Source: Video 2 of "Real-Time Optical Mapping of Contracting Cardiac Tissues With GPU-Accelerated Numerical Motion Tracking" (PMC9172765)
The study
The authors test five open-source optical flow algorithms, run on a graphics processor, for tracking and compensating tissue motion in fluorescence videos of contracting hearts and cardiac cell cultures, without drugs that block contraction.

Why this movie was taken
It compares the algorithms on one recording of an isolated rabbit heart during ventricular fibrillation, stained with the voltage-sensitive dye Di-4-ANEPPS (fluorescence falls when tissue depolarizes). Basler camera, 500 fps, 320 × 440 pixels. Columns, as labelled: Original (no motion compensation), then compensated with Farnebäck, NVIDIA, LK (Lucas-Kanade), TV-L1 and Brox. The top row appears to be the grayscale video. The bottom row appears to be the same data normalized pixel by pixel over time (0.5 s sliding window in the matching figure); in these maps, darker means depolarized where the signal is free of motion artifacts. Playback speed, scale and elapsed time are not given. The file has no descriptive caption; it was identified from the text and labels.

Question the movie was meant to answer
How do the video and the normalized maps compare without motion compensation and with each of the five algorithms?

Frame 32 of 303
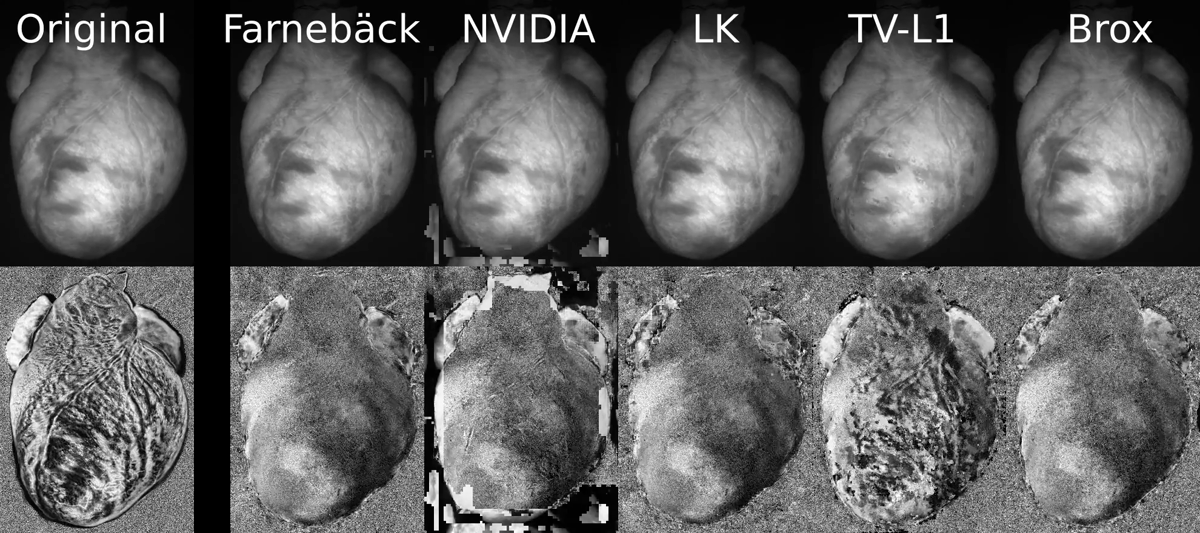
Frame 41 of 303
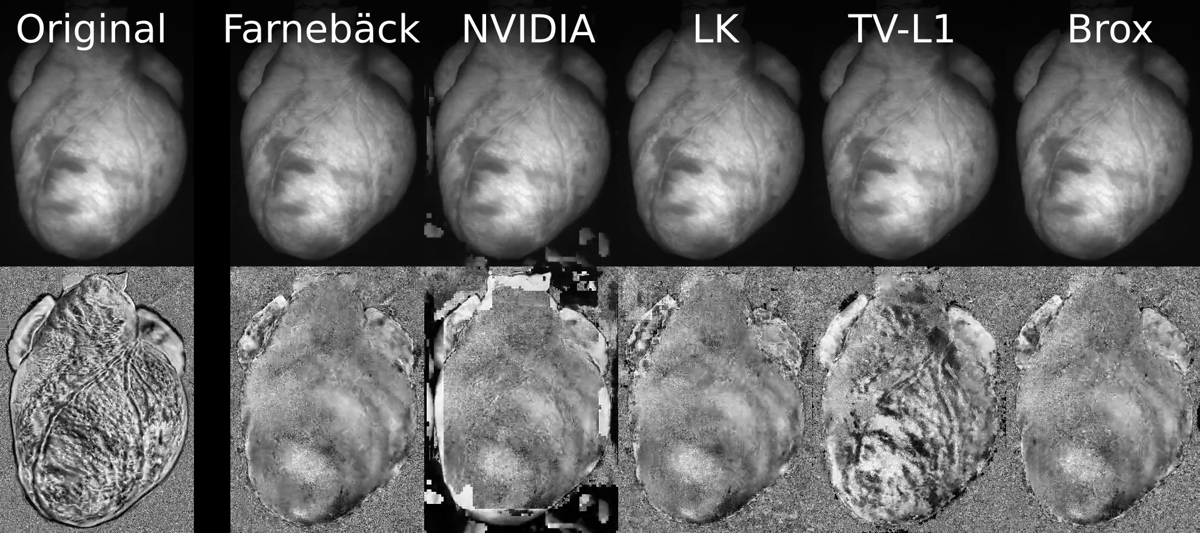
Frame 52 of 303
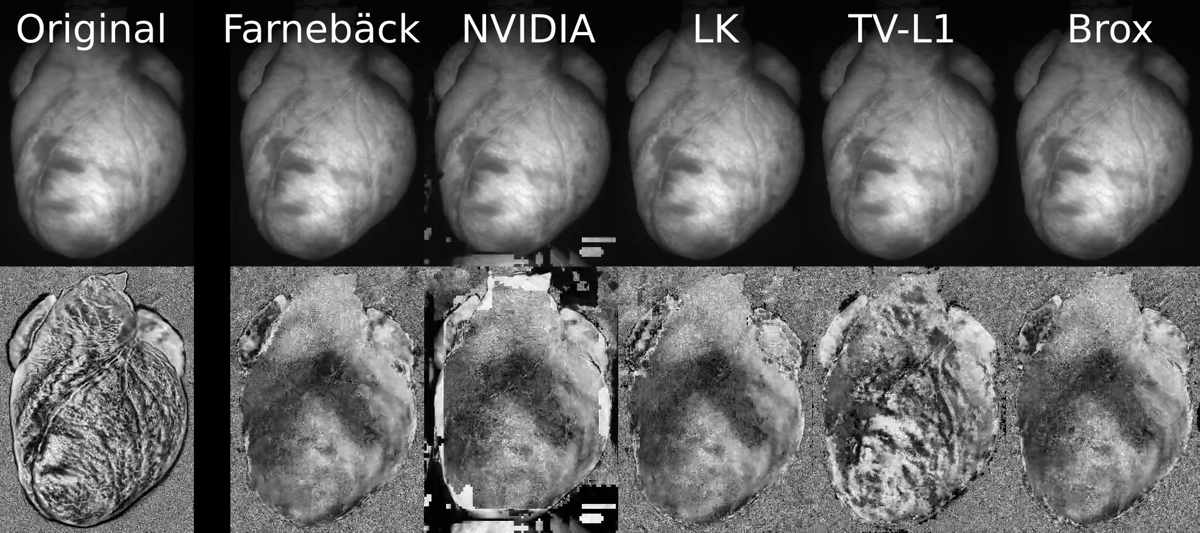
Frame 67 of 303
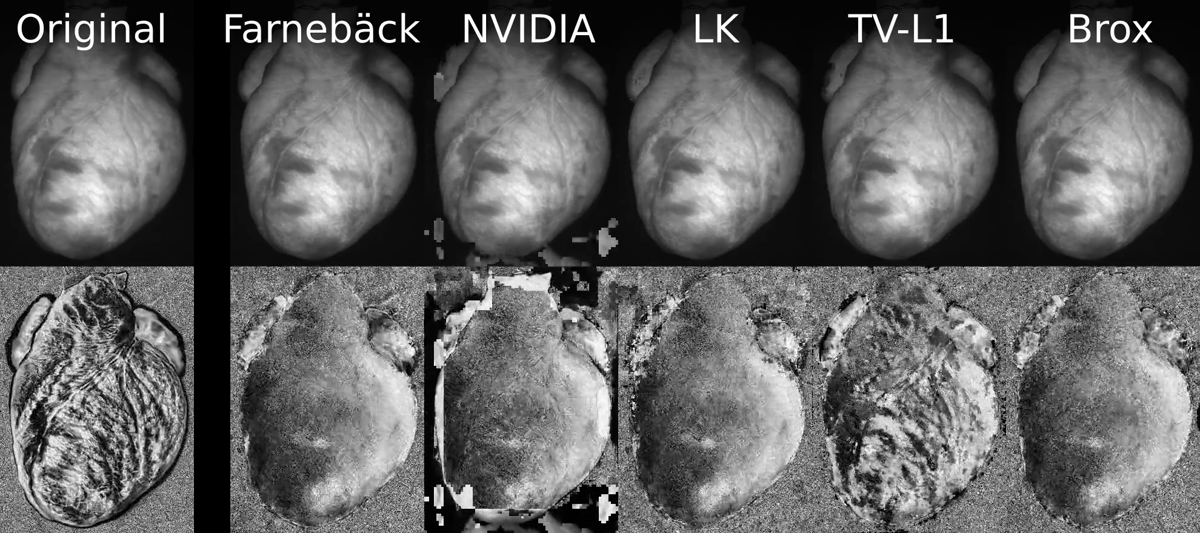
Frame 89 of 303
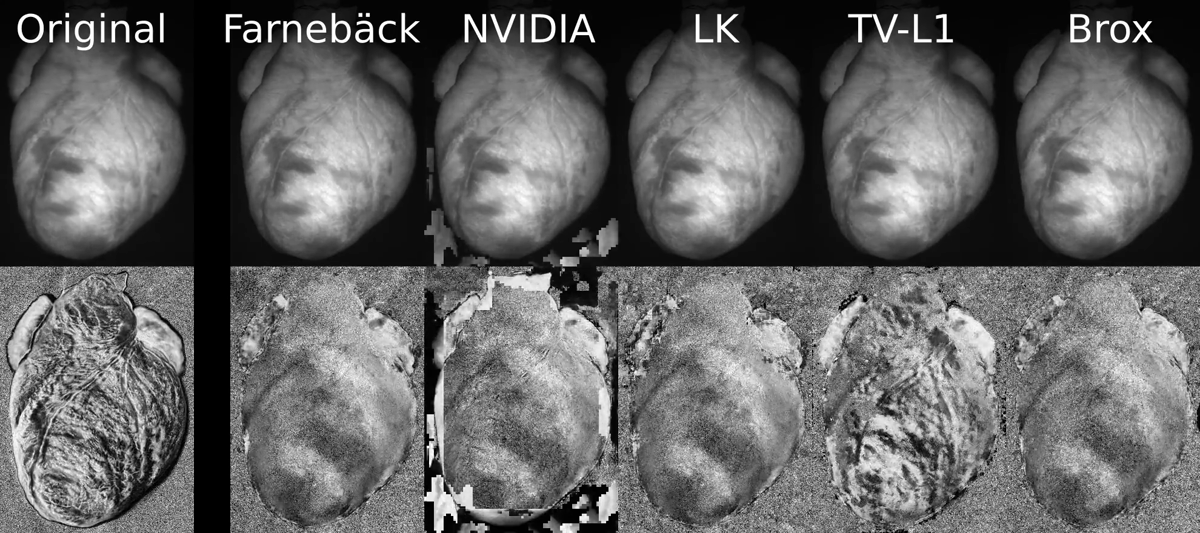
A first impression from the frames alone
A steady fast rhythm beside the oblique vessel, with slower and less regular activation across the ventricle. Seen: my earlier tracking of the Farnebäck, NVIDIA, LK and Brox maps found ten activations beside the vessel, 28.4 ± 1.0 frames apart (frames 21 to 277). Strong upstrokes in the opposite mid-ventricle came only every 44–58 frames or so. Inference: the vessel side may lie close to a fast source, or to a driven intramural or septal circuit, with intermittent (Wenckebach-like or near 2:1) block beyond it. A nearly fixed cycle is striking when surface wave paths change from beat to beat. Limit: the vessel site is not always first, so it may be a regular follower rather than the source.

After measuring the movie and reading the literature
Regular patch beats fast; its neighbour skips beats
In one fibrillating rabbit heart, muscle beside a coronary vessel was activated ten times at nearly even spacing, but only one of those ten waves could be followed clearly into the neighbouring muscle: four or five faded out and four met tissue already excited by another wave.

First, what came out against a neat story. The vessel side is not the only regular site, recovery time did not cleanly predict which waves fail, and no available test can place a source below the surface.

The first reader's numbers hold. Beside the oblique vessel, muscle depolarises ten times between frames 22 and 276, 28.3 +/- 1.0 frames apart, with the same timing in three algorithms and one extra event in the fourth. Mid-ventricular muscle shows six strong upstrokes, at 50, 108, 158, 201, 249 and 298. Fronts propagate and steps are visible before normalisation, so artefact is unlikely, though the tissue also moves near this period.

Following each vessel wave towards the mid-ventricle shows what the slow rhythm is made of. Of ten waves, four end about half-way, one fades to a weak deflection and one crosses clearly, with a delay at the border. In the other four the mid-ventricle is activated at the same time as, or before, the tissue between, so it was excited by another wave; two of these run leftwards, from the lateral side. Intermittent failure beyond the vessel side is therefore seen. A slow region simply driven by the vessel side is not.

The cause is untested. Short recovery (under 20 frames) goes with more failure and long recovery (over 40) with none, but failures are also common at 32-40 frames and the medians nearly coincide. Refractoriness may contribute; depth or source-sink mismatch may too. Wenckebach delay cannot be shown from a single crossing.

The lower left ventricle is a second regular territory, 30.2 +/- 0.7 frames, lagging the vessel side by a further 1.65 frames per beat and entered mainly from its lateral side (9 of 10 beats). When weak upstrokes are counted, most of the ventricle runs near 29-30 frames. The vessel side is entered up-right in 7 of 10 beats and leads its surroundings more often late in the clip, so a nearby source is possible but not shown.

The one other VF recording measured, Video 3, also has two regular territories with a sharp border, over five or six beats; block was not tested there.

The passages and figures viewed (3, 5, 11, S8) do not report this. Uneven dominant frequency in contracting rabbit VF is published (PMC7264405), and demarcated frequency domains are a known feature of fibrillatory conduction (PMC3465829). This is one well-resolved border, in one heart, over ten beats with no time scale: a case of a known kind.

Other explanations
1. Vessel side close to a fast source (focal, septal, intramural): about 0.15. For: direction up-right in 7 of 10 beats; from 134 on, 0-1 earlier sectors in 5 of 6 beats. Against: 3 of 10 enter otherwise (22, 50, 163); 4 of the first 4 beats have 2-4 earlier sectors; plane fits are often poor (r2 0.07-0.81); lower LV is entered from the lateral side in 9 of 10 beats, with other algorithms giving similar counts. The needed test (needles, opposite face, longer record) cannot be run.
2. Wenckebach-like block into mid-LV: about 0.07. Only one clear crossing exists (193), so stepwise lengthening cannot be shown. The growing vessel-to-lower-LV lag resembles it, but the opposite entry direction favours two unequal rhythms.
3. Near 2:1 block: partly. Failures alternate early on (22, 79, 134), but the successes between are mostly not conducted from the vessel, and the ratio 49.5/28.5 is about 1.7.
4. Same rate everywhere, skips only low amplitude: about 0.2 as a contributor; true at some nearby sites, not at the core for 134, 222, 276.
5. Motion, normalisation or compression: about 0.05; four-algorithm agreement and propagating fronts argue against, shared motion period argues for caution.
6. Chance run of ten at a chosen site: about 0.1.

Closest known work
Nearest opened: PMC7264405 (passages). Same: contracting isolated rabbit hearts in VF, Di-4-ANEPPS, motion tracking, spatially uneven dominant-frequency maps (15 +/- 4 Hz without and 9 +/- 2 Hz with Blebbistatin). Left as new: only the wave-by-wave fate at one border (1 crossing, 4 failures, 1 weak, 4 pre-empted) and the slowly drifting pair of regular territories, in one recording.
PMC6215772 (passages): review; rat VF with highest dominant frequency over a large area and not a point.
PMC3465829 (passages): atrial fibrillation; demarcated frequency domains called a landmark of fibrillatory conduction.
PMC4935945 (opening only in search results): modelled dynamical Wenckebach block.
From memory, a lead only: frequency domains with Wenckebach-like block in VF of isolated hearts, about 2000.

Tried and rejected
My first version said a recovery time of about 30-35 frames set the block and that the wave at 107 crossed promptly. Both are withdrawn: the recovery test was not monotonic, and at 107 the mid-LV fired before the tissue at x 88-104. Also rejected: single fast source beside the vessel as shown; stepwise Wenckebach; exact 2:1; singularity core at mid-LV (density low there); pixelwise dominant-frequency map alone (slow drift dominates at edges); eye calibration of time.

